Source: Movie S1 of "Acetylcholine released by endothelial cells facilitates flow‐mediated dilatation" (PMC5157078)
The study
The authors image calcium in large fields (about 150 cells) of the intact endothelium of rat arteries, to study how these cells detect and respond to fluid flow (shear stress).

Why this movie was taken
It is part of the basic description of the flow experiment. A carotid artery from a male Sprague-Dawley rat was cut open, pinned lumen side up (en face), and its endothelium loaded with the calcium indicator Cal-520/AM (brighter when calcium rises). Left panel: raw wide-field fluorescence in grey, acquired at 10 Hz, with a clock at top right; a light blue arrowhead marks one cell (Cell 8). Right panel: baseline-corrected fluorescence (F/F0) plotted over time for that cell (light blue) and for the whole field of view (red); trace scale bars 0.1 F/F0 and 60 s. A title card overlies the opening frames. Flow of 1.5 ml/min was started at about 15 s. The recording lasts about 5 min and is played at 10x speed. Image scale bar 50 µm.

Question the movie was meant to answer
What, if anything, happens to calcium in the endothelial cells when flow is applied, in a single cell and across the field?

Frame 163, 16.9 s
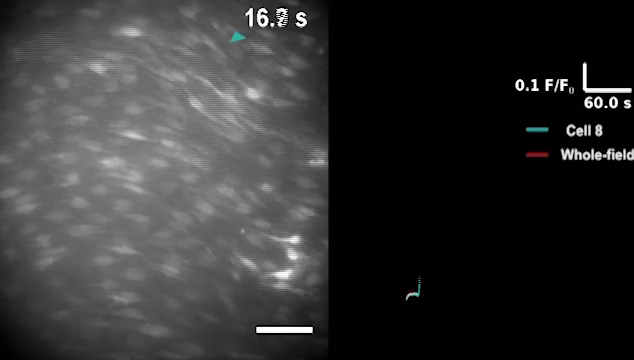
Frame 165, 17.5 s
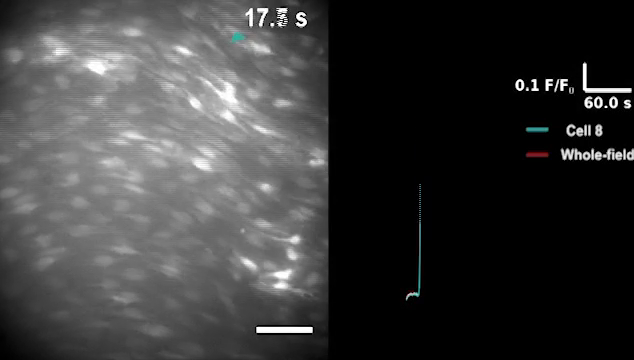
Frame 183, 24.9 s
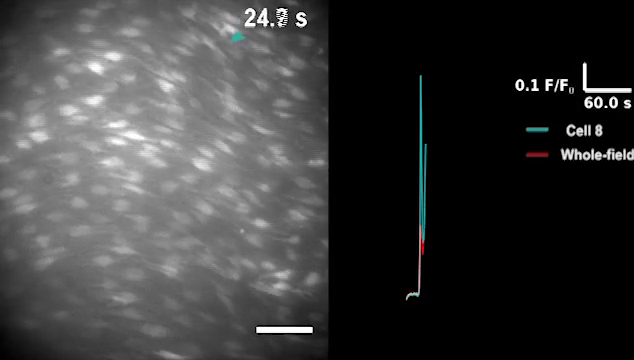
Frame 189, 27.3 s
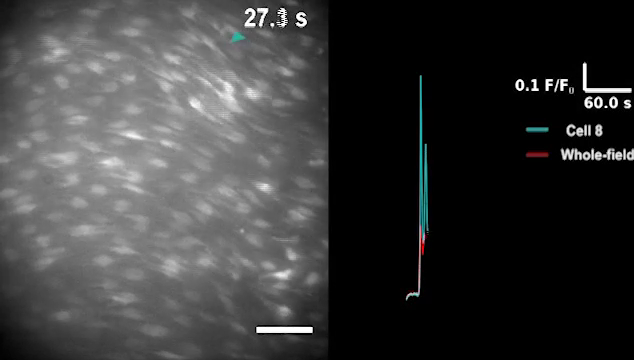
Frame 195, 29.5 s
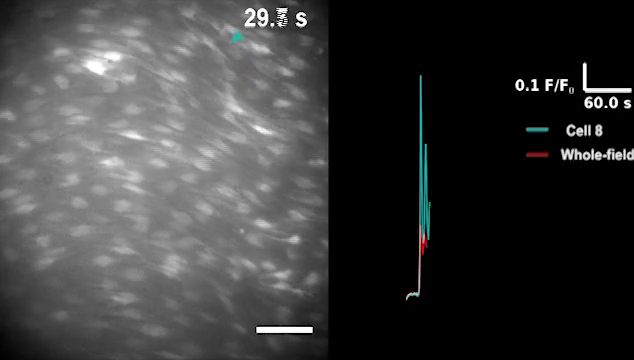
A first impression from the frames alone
Near-complete recruitment in a few seconds looks agonist-like and may need acetylcholine. Seen: cells are quiet before flow, a minority respond first from scattered sites, and 97% of cell bodies are up by more than 0.1 F/F0 by about 18.4 s, followed by repeated spikes. This resembles receptor-driven IP3 signalling more than a uniform entry current. The companion carotid recording with atropine, described in my summary, had no measured cell rising by 0.15 against about 80% in its control. Inference: flow may release acetylcholine locally, which then acts on muscarinic receptors, so part of the latency map could reflect release and spread. This movie alone does not test that.

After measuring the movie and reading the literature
Flow-triggered calcium rise depends on released acetylcholine
When fluid starts to flow over the inner lining of a rat artery, calcium rises across the imaged sheet in about three seconds, and the source paper already reports that this depends on acetylcholine released by the lining itself.

The sheet of endothelium is quiet until flow begins, then brightens everywhere in about three seconds. By the reader's measure the numbers hold: 0 of 158 cell bodies above F/F0 1.1 before flow and 154 of 158 at about 18.5 s. But their meaning must be narrowed. Areas between cells cross the same line equally often. After local background is removed, 75 of 158 cells clearly rise by 20 s and 101 of 158 by 34 s, a lower bound. Repeated spikes survive the correction in 55% of cells. The first 19 responders are grouped on the right more than scattered.

The rise appears in four of four other flow movies. Atropine removes it in two of two: in S8 from 99% of 184 cells, twice, to none, and in S9 from 100% to 7% of 203 cells. This is seen. It shows dependence on muscarinic receptors; it does not show that acetylcholine is released.

Release is the source paper's title claim, and rests on pharmacology I read but could not test. Added acetylcholinesterase leaves 0.06 of the peak. Neostigmine evokes activity without flow. Nerve block and vesicular block do nothing. Decynium 22 abolishes the response. Atropine and a PLC blocker spare calcium release by caged IP3. Arteries that lost the flow response after pentobarbital still answer added acetylcholine. ATP blockers leave the response intact. The reader would have been refuted by a response surviving acetylcholine breakdown; the paper reports loss.

Evidence on the other side: the synthesis blocker leaves about half the mean peak although the text says abolished, corticosterone leaves more than half, and some local activity persists with atropine in mesenteric artery. I found no measurement of acetylcholine in effluent, no viscosity test and no second antagonist. I put the mechanism at about 85% for these preparations.

The remaining item is where the response starts. Onset runs right to left here (R2 0.77 raw, 0.17-0.29 corrected), but not strongly in the other four flow movies (0.01-0.29). The order of cells recurs in the second oscillation during steady flow (Spearman 0.52 corrected, n=70). I infer clusters of sensitive cells with spreading waves, as the paper shows for flow (Figs 4, 8) and PMC4836367 for added acetylcholine. The finding is real, and it is already the paper's main result.

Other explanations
1. Entry current (TRPV4 or similar) as main trigger, about 6%. Against: 0 of 184 cells respond with atropine; a TRPV4 agonist gave a slower, patchy rise; ruthenium red had no effect in the paper. For: the similarity argument alone is weak, since the agonist arrives slowly in S6 and onset speed is not comparable; literature gives TRPV4 a role (titles and abstracts only).
2. ATP release, about 4%. For: reported in cultured pulmonary endothelium (PMC6297820). Against: apyrase, suramin and probenecid left responses near 1.0 of control (Fig 22).
3. Rundown, off-target atropine, or no flow delivered, about 4%. Against: two prior flow recordings are equal (99%, 99%), some recovery after washout (Fig 15A), caged IP3 intact. A 2-3% brightness dip near flow onset is present in control and atropine recordings of S8 (110.2 to 107.6; 98.1 to 95.4); I infer flow was delivered. Not excluded by S8 itself: no time-matched vehicle recording in the movie.
4. Focus or stray light as sole cause, under 1%: single cells spike after local subtraction. It does inflate the 97%.
5. Latency map set partly by ACh carried downstream, about 10% as contributor. For: right-to-left order in S1. Against: weak after subtraction (R2 0.17-0.29), not strong in 4 of 4 other movies, and the order recurs during steady flow, which fits clustered sensitive cells and cell-to-cell waves.

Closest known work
PMC5157078 (source; opened): same observation, same inference, and the AChE and synthesis-block tests the reader asks for. Left as new: nothing in the finding itself; only a measured onset order in one movie.
PMC4836367 (opened): added ACh in rat carotid activates clusters of sensitive cells first, then neighbours, then unsynchronised oscillations, with the first wave reproducible. Same pattern; stimulus is ACh, not flow. It also names changing ACh concentration as a possible cause of apparent waves.
PMC6297820 (opened): shear releases ATP at caveolae in cultured human cells; like logic, different messenger.
PMC1959246, PMC7139994 (not opened; abstracts): TRPV4 in shear responses or carotid calcium signals.

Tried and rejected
F/F0 > 1.1 as a count of recruited cells: rejected, gaps cross equally. The sweep as a general transport sign: rejected, raw plane R2 S2 0.11, S3 0.01, S8 0.12 and 0.17, S9 0.29; these exceed zero and S2 exceeds its shuffle limit (0.034), so a mild spatial order is not excluded. Haze as the only source of the repeated cell order: rejected, it persists at 0.52 in subtracted traces and 0.45 after removing the plane. Clipping: at most 1.1% of cell pixels. Atropine baseline choice: two baselines give 0% each. In S3, 14% of cells already exceeded 1.1 within the pre-ACh window because flow oscillations continue, so its 100% after ACh is not a clean count. Limits: frames 0.4 s apart (1.2 s in S8, 0.2 s in S2), compressed display-scaled video, my segmentation not the authors'.

